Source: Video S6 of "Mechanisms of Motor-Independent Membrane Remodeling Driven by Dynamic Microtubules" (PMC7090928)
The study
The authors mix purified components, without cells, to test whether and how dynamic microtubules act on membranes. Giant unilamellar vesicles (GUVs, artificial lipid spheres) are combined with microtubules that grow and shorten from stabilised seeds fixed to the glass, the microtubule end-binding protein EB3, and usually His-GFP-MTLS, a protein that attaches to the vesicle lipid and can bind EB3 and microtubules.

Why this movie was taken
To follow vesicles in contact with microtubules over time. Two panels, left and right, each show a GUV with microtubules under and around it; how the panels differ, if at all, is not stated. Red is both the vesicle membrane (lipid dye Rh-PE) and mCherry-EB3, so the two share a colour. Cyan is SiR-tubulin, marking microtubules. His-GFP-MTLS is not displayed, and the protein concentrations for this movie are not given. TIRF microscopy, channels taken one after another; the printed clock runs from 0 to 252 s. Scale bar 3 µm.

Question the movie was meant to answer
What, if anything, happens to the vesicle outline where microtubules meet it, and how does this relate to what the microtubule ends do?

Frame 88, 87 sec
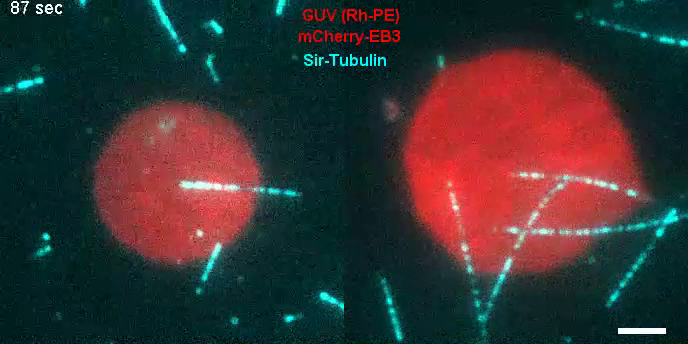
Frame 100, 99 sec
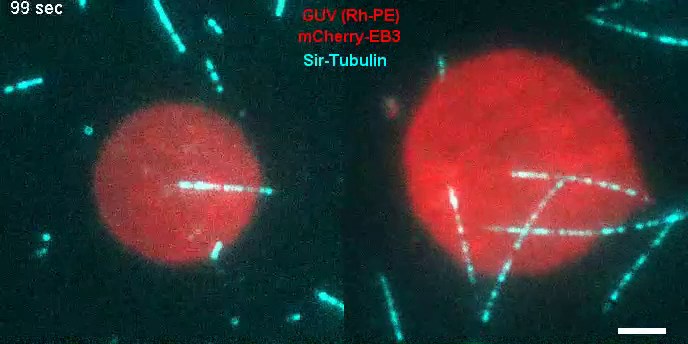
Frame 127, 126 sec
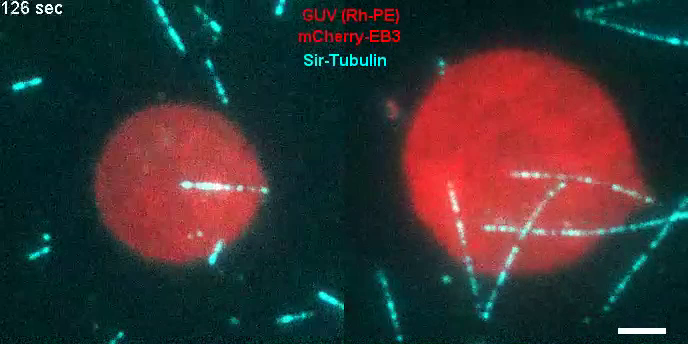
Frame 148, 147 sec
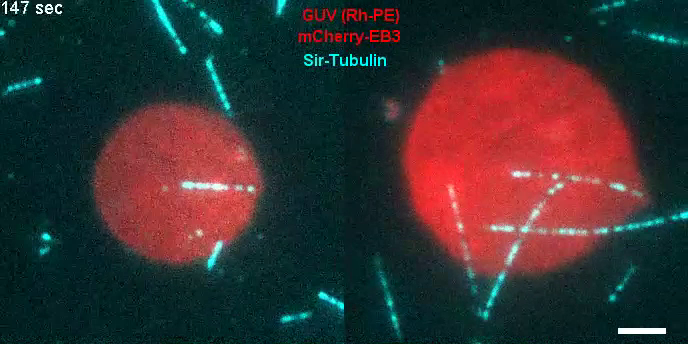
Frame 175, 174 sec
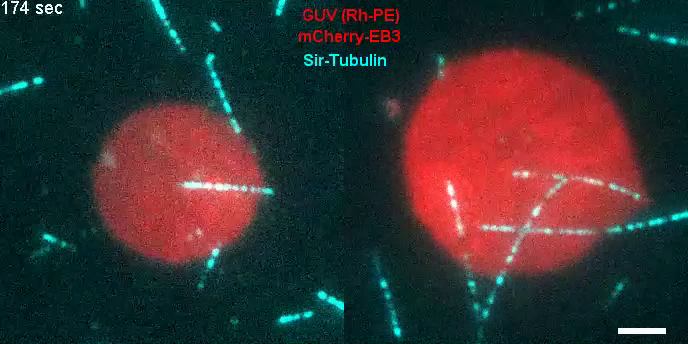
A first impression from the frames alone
The same microtubule deforms the membrane only when its tip regrows from the edge, and does so twice. Seen: while the end lies beyond the rim (0-96 s) the vesicle stays round. After shortening to the rim, regrowth raises a small point (about 117-138 s), the point vanishes as tubulin withdraws (144-147 s), and it re-forms at about 159-168 s. Inference: what matters may be a growing tip meeting the membrane edge, rather than lattice crossing it. This acts as an internal control because vesicle, shaft and solution are unchanged. It fits both EB3-MTLS tip capture and pushing at a confined edge.

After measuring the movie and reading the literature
Vesicle edge bulges only near microtubule's growing end
On one artificial vesicle, a microtubule's regrowing end twice raised a small point in the membrane edge, and the edge stayed round when that end lay far outside; the paper already plots what appears to be this same vesicle and explains the points as membrane held by a growing end until the end shrinks or the membrane lets go.

Tests that could not be run come first. EB3 and MTLS are not visible separately, there is no linker-free movie of a tip meeting a rim, and no end here approached the rim by any route other than regrowth after shortening. The mechanism is therefore inferred, and the claim covers one microtubule on one vesicle.

The left vesicle sits over a microtubule that crosses its rim. For 96 s the end lies 1.6-2.7 µm outside and the rim above the shaft is flat. The microtubule then shortens to the rim within about 6 s. As it regrows, rim and end advance together and a point rises to 0.24 µm; it drops to 0.08 µm at 144 s as tubulin withdraws. A second peaks at 0.36 µm at 168 s. Bumps above anything on microtubule-poor rim (0.149 µm) occur in 0 of 41 images with the end more than 1 µm out, 3 of 16 at 0.45-1 µm, and 14 of 28 with the end at the rim. The points are wide cones, so an EB3 spot does not explain them.

Several measurements limit the first reader's account. Half of the tip-at-rim images show no point. The rim is not fully flat between points, and a small residue persists to about 192 s with the end already outside. A third return to the rim, at 240-252 s, gave 0.07 µm before the movie ended. The second point was lost differently from the first: between 168 and 174 s the end moved out while the membrane slid back. A broad change at the upper-right rim, beside another microtubule, remains unexplained.

The preferred explanation is attachment of membrane to the growing end, with linkers too few to hold it (about 75%). Pushing by polymerisation is the main rival. The paper reports no tubes without MTLS, which weighs against pushing alone but does not address sub-micron points. Video S4 repeats the rise of a point from a flat rim twice on one microtubule.

The paper already has this. Figure S4F appears to show this vesicle, with outline and kymograph containing the flat rim, the shortening and both excursions, and its legend names detachment. The text gives shrinkage and detachment as the two ways of retracting, citing Video S6. Figure 3H and 3J compare contact types and detachment across many events. What is left is the wording of one kymograph as an internal control, and a mismatch of 5 versus 15 nM MTLS between panel and legend. I score it low.

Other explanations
1. Pure polymerisation pushing, then slipping past. For: the point rides on the tip and goes when the tip escapes. Against: the microtubule lies beneath the vesicle, and vesicles without MTLS form no tubes, though small points there are not reported. Not tested here. About 20%, perhaps as a contributor.
2. EB3 spot, SiR bleed or compression. Against: wide cone; free tips below threshold. <3%.
3. Thermal or whole-rim fluctuation. Against: 0.24 and 0.36 µm versus 0.149 µm maximum elsewhere (136 nm with the same averaging). <2%.
4. Spreading along the shaft. Against: no bump with 1.6-2.7 µm of shaft outside at 0-96 s. For a small part: the residue that stays to 192 s with the tip 0.7-0.9 µm out. <5% for the points themselves.
5. A change in tension or adhesion around 100 s. Against: near-flat again at 222-240 s with the tip far out. But the last return to the rim (240-252 s) gave only 0.07 µm before the movie ended, so not excluded. About 5%, as a contributor.

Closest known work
PMC7090928 (opened; the source): same vesicle, event and explanation; differs only in not wording the comparison as a control, so that wording is all that is left as new. No other paper was opened. From search openings only: PMC12084157 (microtubules and motors inside vesicles) and PMC7606470 (plant ER moving with plus ends through ARK1), both different in geometry and driver. The cell work that the source cites as refs 6-8 was not opened.

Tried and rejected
First kymograph missed the microtubule by about 11 px because of the viewer's label strip; redone. A circle-fit map had a standing offset at the right rim; replaced by change from the first 100 s against local flanks. A second microtubule touching the upper-right rim from outside coincided with a broad change up to 0.26 µm, largest at 210-219 s around that tip's withdrawal; it is a counter-example to 'only a growing tip at this site changes the outline', or noise from whole-vesicle motion, and I could not decide. Right-vesicle tracking gave rim-tip correlation 0.72 but was too noisy to rely on, and after about 205 s its tip estimate moved out while the rim did not. Searches 23, 24, 29, 30, 33 found nothing closer than the source.

